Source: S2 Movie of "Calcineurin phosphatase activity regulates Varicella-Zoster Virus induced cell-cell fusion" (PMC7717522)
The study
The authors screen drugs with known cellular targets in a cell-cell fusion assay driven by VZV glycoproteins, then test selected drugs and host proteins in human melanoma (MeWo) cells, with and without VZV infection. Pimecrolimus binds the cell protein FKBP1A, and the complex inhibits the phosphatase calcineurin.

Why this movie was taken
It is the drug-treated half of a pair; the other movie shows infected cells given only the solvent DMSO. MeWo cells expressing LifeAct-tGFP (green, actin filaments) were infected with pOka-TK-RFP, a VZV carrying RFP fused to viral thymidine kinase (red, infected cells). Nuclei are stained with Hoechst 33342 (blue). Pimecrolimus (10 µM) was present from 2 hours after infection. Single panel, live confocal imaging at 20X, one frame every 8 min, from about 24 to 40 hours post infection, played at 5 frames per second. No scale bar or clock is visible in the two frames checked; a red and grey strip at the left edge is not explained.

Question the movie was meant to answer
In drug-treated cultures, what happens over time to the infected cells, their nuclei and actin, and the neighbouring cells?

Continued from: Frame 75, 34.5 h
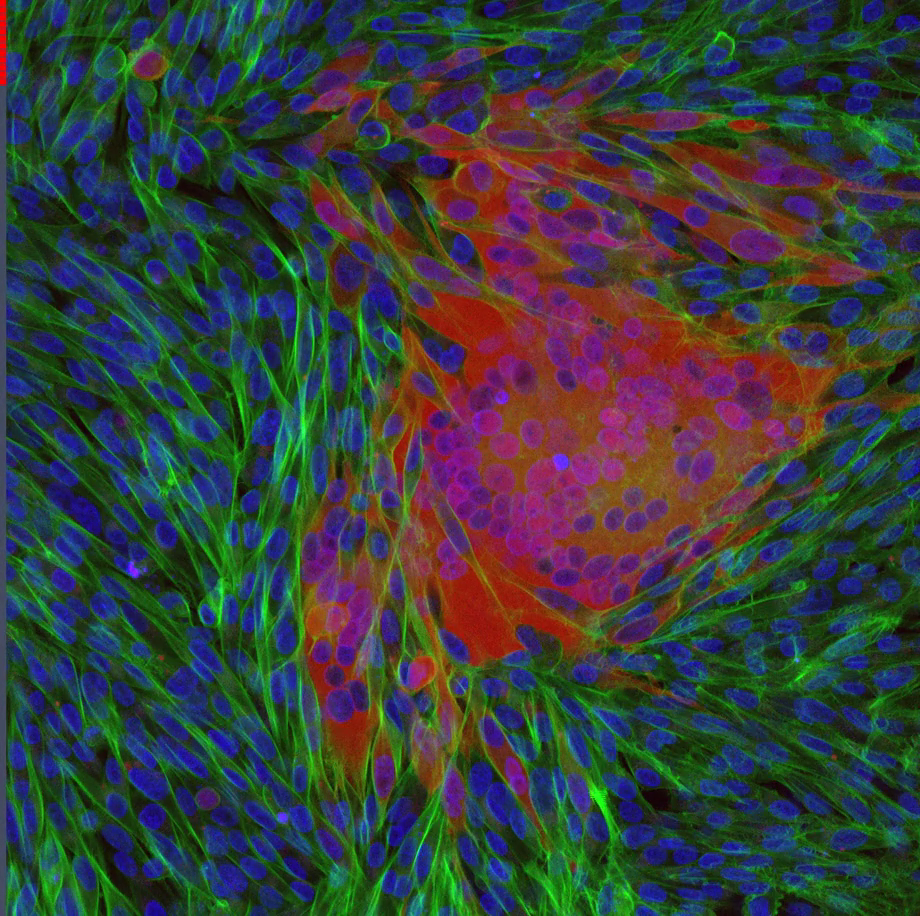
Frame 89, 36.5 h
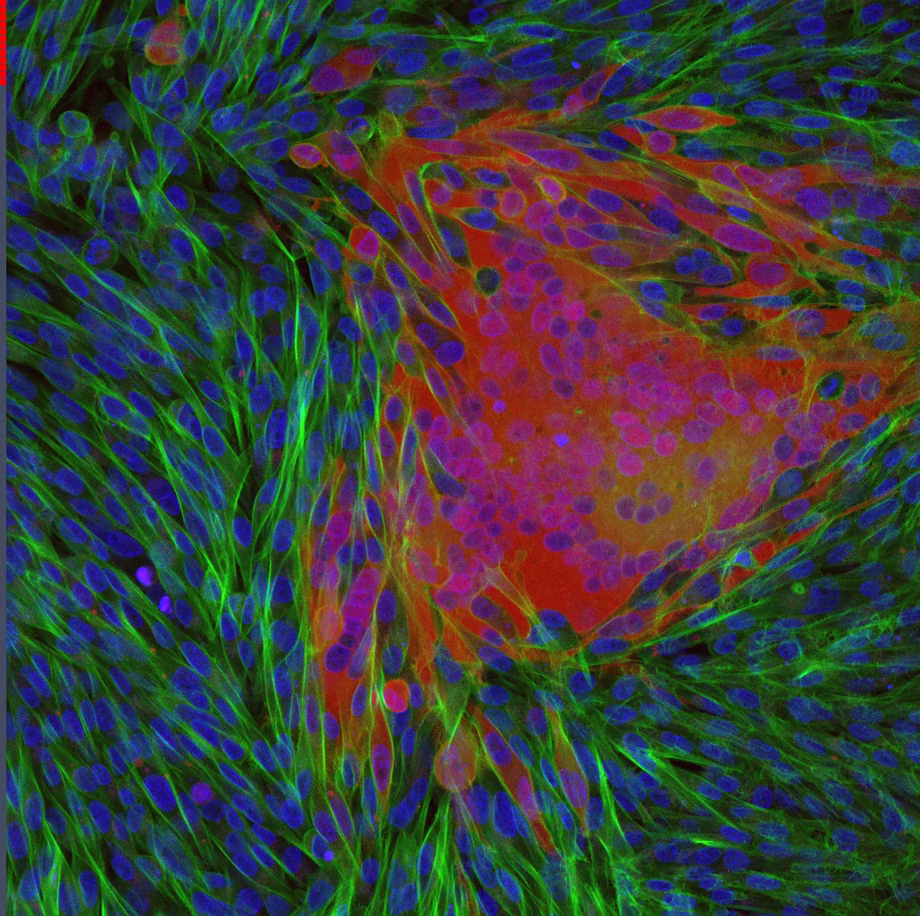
The central syncytium is now merging with the upper focus, still under pimecrolimus. At 34.5 h, actin-outlined cells partly divided the focus from the nuclear cluster. Over the next two hours many of these borders disappear, and TK-RFP cytoplasm and nuclei run continuously upward, although elongated infected cells along the outer side stay separate. Nuclei fill much of the formerly nucleus-poor space on the upper side, while the LifeAct-rich core beside the side lobe persists and widens, with a few nuclei inside it. The ring thus becomes a broad, lopsided field; new nuclei are probably arriving faster than they can be arranged around one centre. The lobe itself pushes farther between neighbours, and two TK-RFP-negative cells with actin rims sit within the syncytium's outline, probably overlying it unfused.

The second syncytium gains little and narrows, its nuclei lining up in a column. Around the foci, rounding becomes commoner: an infected spindle cell on the upper flank compacts between 35.8 and 36.5 h, and a weakly TK-RFP-positive cell below swells into a sphere by 36.2 h. Weakened adhesion is likely, but early death or mitosis cannot be excluded. The distant monolayer remains largely intact.

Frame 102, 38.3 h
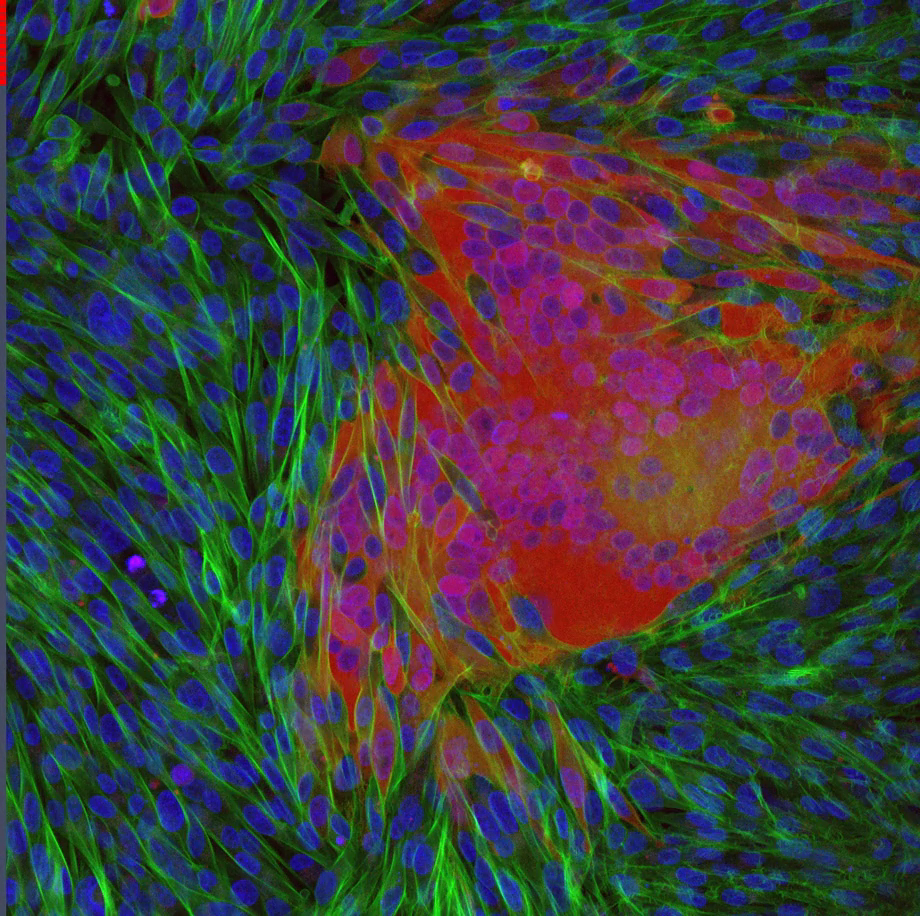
The syncytial system under pimecrolimus keeps consolidating, with two sides filling in. In the upper focus more internal LifeAct borders fade, and rounded nuclei pack together where elongated cells lay at 36.5 h, strengthening the case for merger. TK-RFP also now spans much of the gap to the second syncytium. Actin-outlined cells still cross that zone, so full merger remains uncertain. Along the lower flank, infected strands largely disappear as the syncytium's margin bulges outward into a smooth, nucleus-poor pocket. TK-RFP-poor nuclei gather just inside, probably recent arrivals.

Rounding has different outcomes. A compact infected cell at the upper tip respreads from 36.7 h, so rounding need not mean death. Another, beyond the upper focus, rounds by 36.7 h and ends smaller, perhaps dying.

In the TK-RFP-negative monolayer, one rounded cell condenses its chromatin and separates it into two masses by 38.0 h. This apparent mitosis suggests that neither the drug nor nearby infection prevents division.

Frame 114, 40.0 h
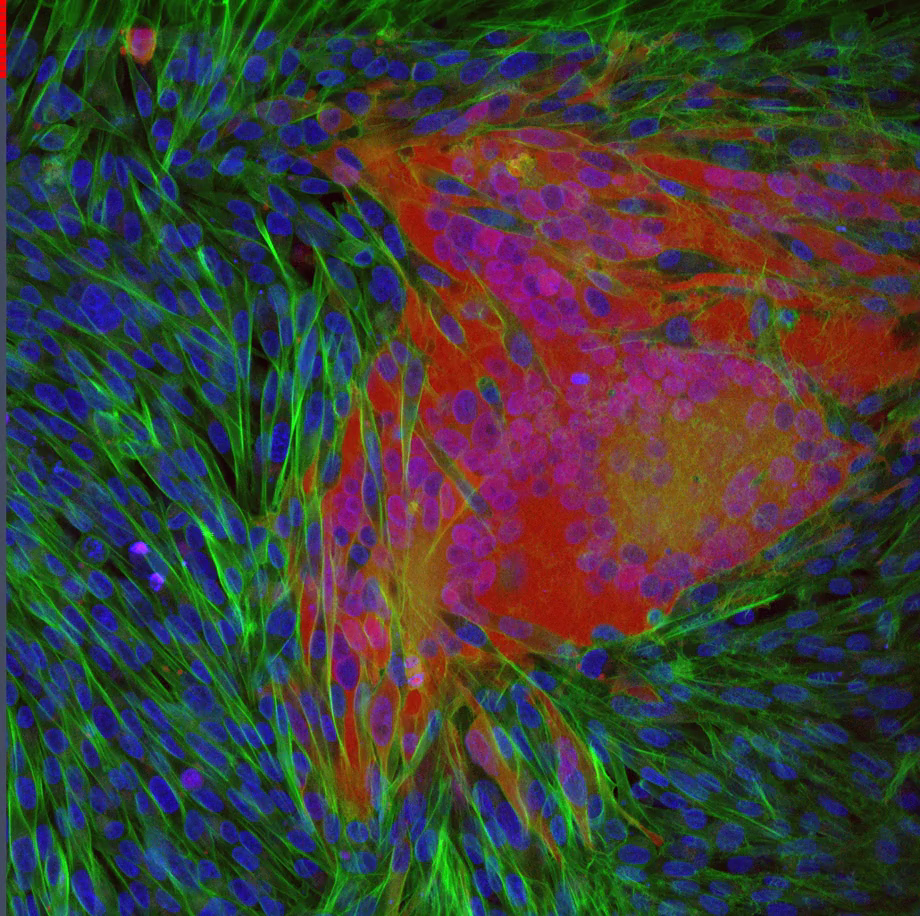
The second syncytium now organises a centre of its own. From about 38.9 h, a nucleus-poor core richer in LifeAct signal becomes distinct where actin-crossed cells had filled the gap to the central syncytium, and by 40.0 h nuclei flank it on both sides. Those facing the central body also adjoin its cytoplasm, so the two have probably merged while keeping separate organising centres. The central LifeAct-rich core persists and widens further, while the separate TK-RFP-rich, nucleus-poor pocket deepens inward.

On the outer side, TK-RFP rapidly fills a weakly labelled tract between about 39.0 and 39.7 h, best explained by fusion and mixing. A curved actin border still divides it from the central nuclei. Several TK-RFP-poor cells also keep their outlines over or among the foci. At the lower end of the new core, two adjacent nuclei in TK-RFP-positive cytoplasm shrink and condense from 39.6 h, possibly early death.

In the TK-RFP-negative monolayer, one cell's chromatin condenses into a bar by 39.2 h, and a second cell beside it, whose nucleus was still intact then, forms another by 39.4 h. These are probably two neighbouring cells in mitosis, not one dividing pair; no chromatin separation is visible.

Pimecrolimus has therefore not abolished fusion, nuclear gathering or neighbour recruitment; whether it enhances or restrains them needs the DMSO movie and replicate fields.

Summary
VZV spreads through this melanoma sheet partly by converting separate cells into shared syncytia. Viral gB and gH-gL, known from other work to drive fusion (PMC4038623), presumably merge membranes here; the movie shows the consequences. At 24.0 h, under pimecrolimus, the central focus already held many nuclei with few LifeAct borders between them. By 25.1 h those nuclei had gathered into a cluster, and by 27.5 h the syncytium had absorbed infected cells toward the upper focus. Abrupt TK-RFP filling at 27.7–28.0 h and again at 29.4–29.5 h indicated rapid cytoplasmic mixing with neighbours; the large nucleus of the second captured cell then travelled inward to the core's rim by 31.4 h. Nuclei ringed a small nucleus-poor pocket at 28.7 h, which closed as a larger core opened on the side-lobe side. As the upper focus merged (34.5–36.5 h), nuclei crowded in from above and the field became lopsided, but this core, rich in LifeAct signal, kept widening to 40.0 h. A second, smaller syncytium captured a neighbour at 33.8–34.5 h and had probably joined the central one by 40.0 h. The cortex kept remodelling, with long actin bundles along straightened margins, while the more distant TK-RFP-negative monolayer stayed largely intact and included apparent mitoses.

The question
In drug-treated cultures, infected cells fuse, lose their internal actin borders, and collect nuclei in clusters and then rings; the syncytia recruit infected and TK-RFP-negative neighbours. Some adjoining cells stay separate for hours, others round up, and one rounded cell respreads. The movie answers the descriptive question clearly for this field: 24.0, 27.5, 29.5, 31.4, 34.5 and 40.0 h show the expansion and nuclear reorganisation. It answers the drug question only partly. In the DMSO movie infected cells also form an expanding syncytium; TK-RFP-positive area grows there from about 7% to 26% of the field, against about 9% to 37% here. That is compatible with more spread under the drug, but this field began with more and separate infected foci, and one field per condition cannot establish a rate difference. Nor does it show calcineurin activity or isolate fusion from viral replication.

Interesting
1. A nucleus-poor core richer in LifeAct signal appears in both syncytia (28.7–40.0 h) and widens in the central one; no comparable large, smooth core is evident in the DMSO field. It could house pooled centrosomes and Golgi with an actin network. The pattern is well supported here, but its contents and any dependence on the drug are unknown, since syncytium size and age also differ. Label γ-tubulin, GM130 and microtubules in size-matched syncytia, then briefly inhibit dynein or depolymerise microtubules.

2. Some TK-RFP-negative or TK-RFP-poor cells remain outlined beside or over syncytia, some for hours, and some vanish late (31.8–31.9 h). They may lack a fusion receptor or a permissive cortex, or simply lie above. Confidence in resistance is low. Fast z-stacks with a membrane marker would separate these, followed by receptor staining.

3. Weak TK-RFP precedes border loss in the second syncytium (33.8–34.5 h), and TK-RFP-poor nuclei then join its cluster. Small pores could leak protein before full merger, although new viral expression could also explain it. Other neighbours fill abruptly (29.4–29.5 h), so a slow first stage is not universal. Confidence is moderate for the sequence, low for pores. Photoactivate a cytoplasmic protein in the syncytium and time its entry against membrane loss.

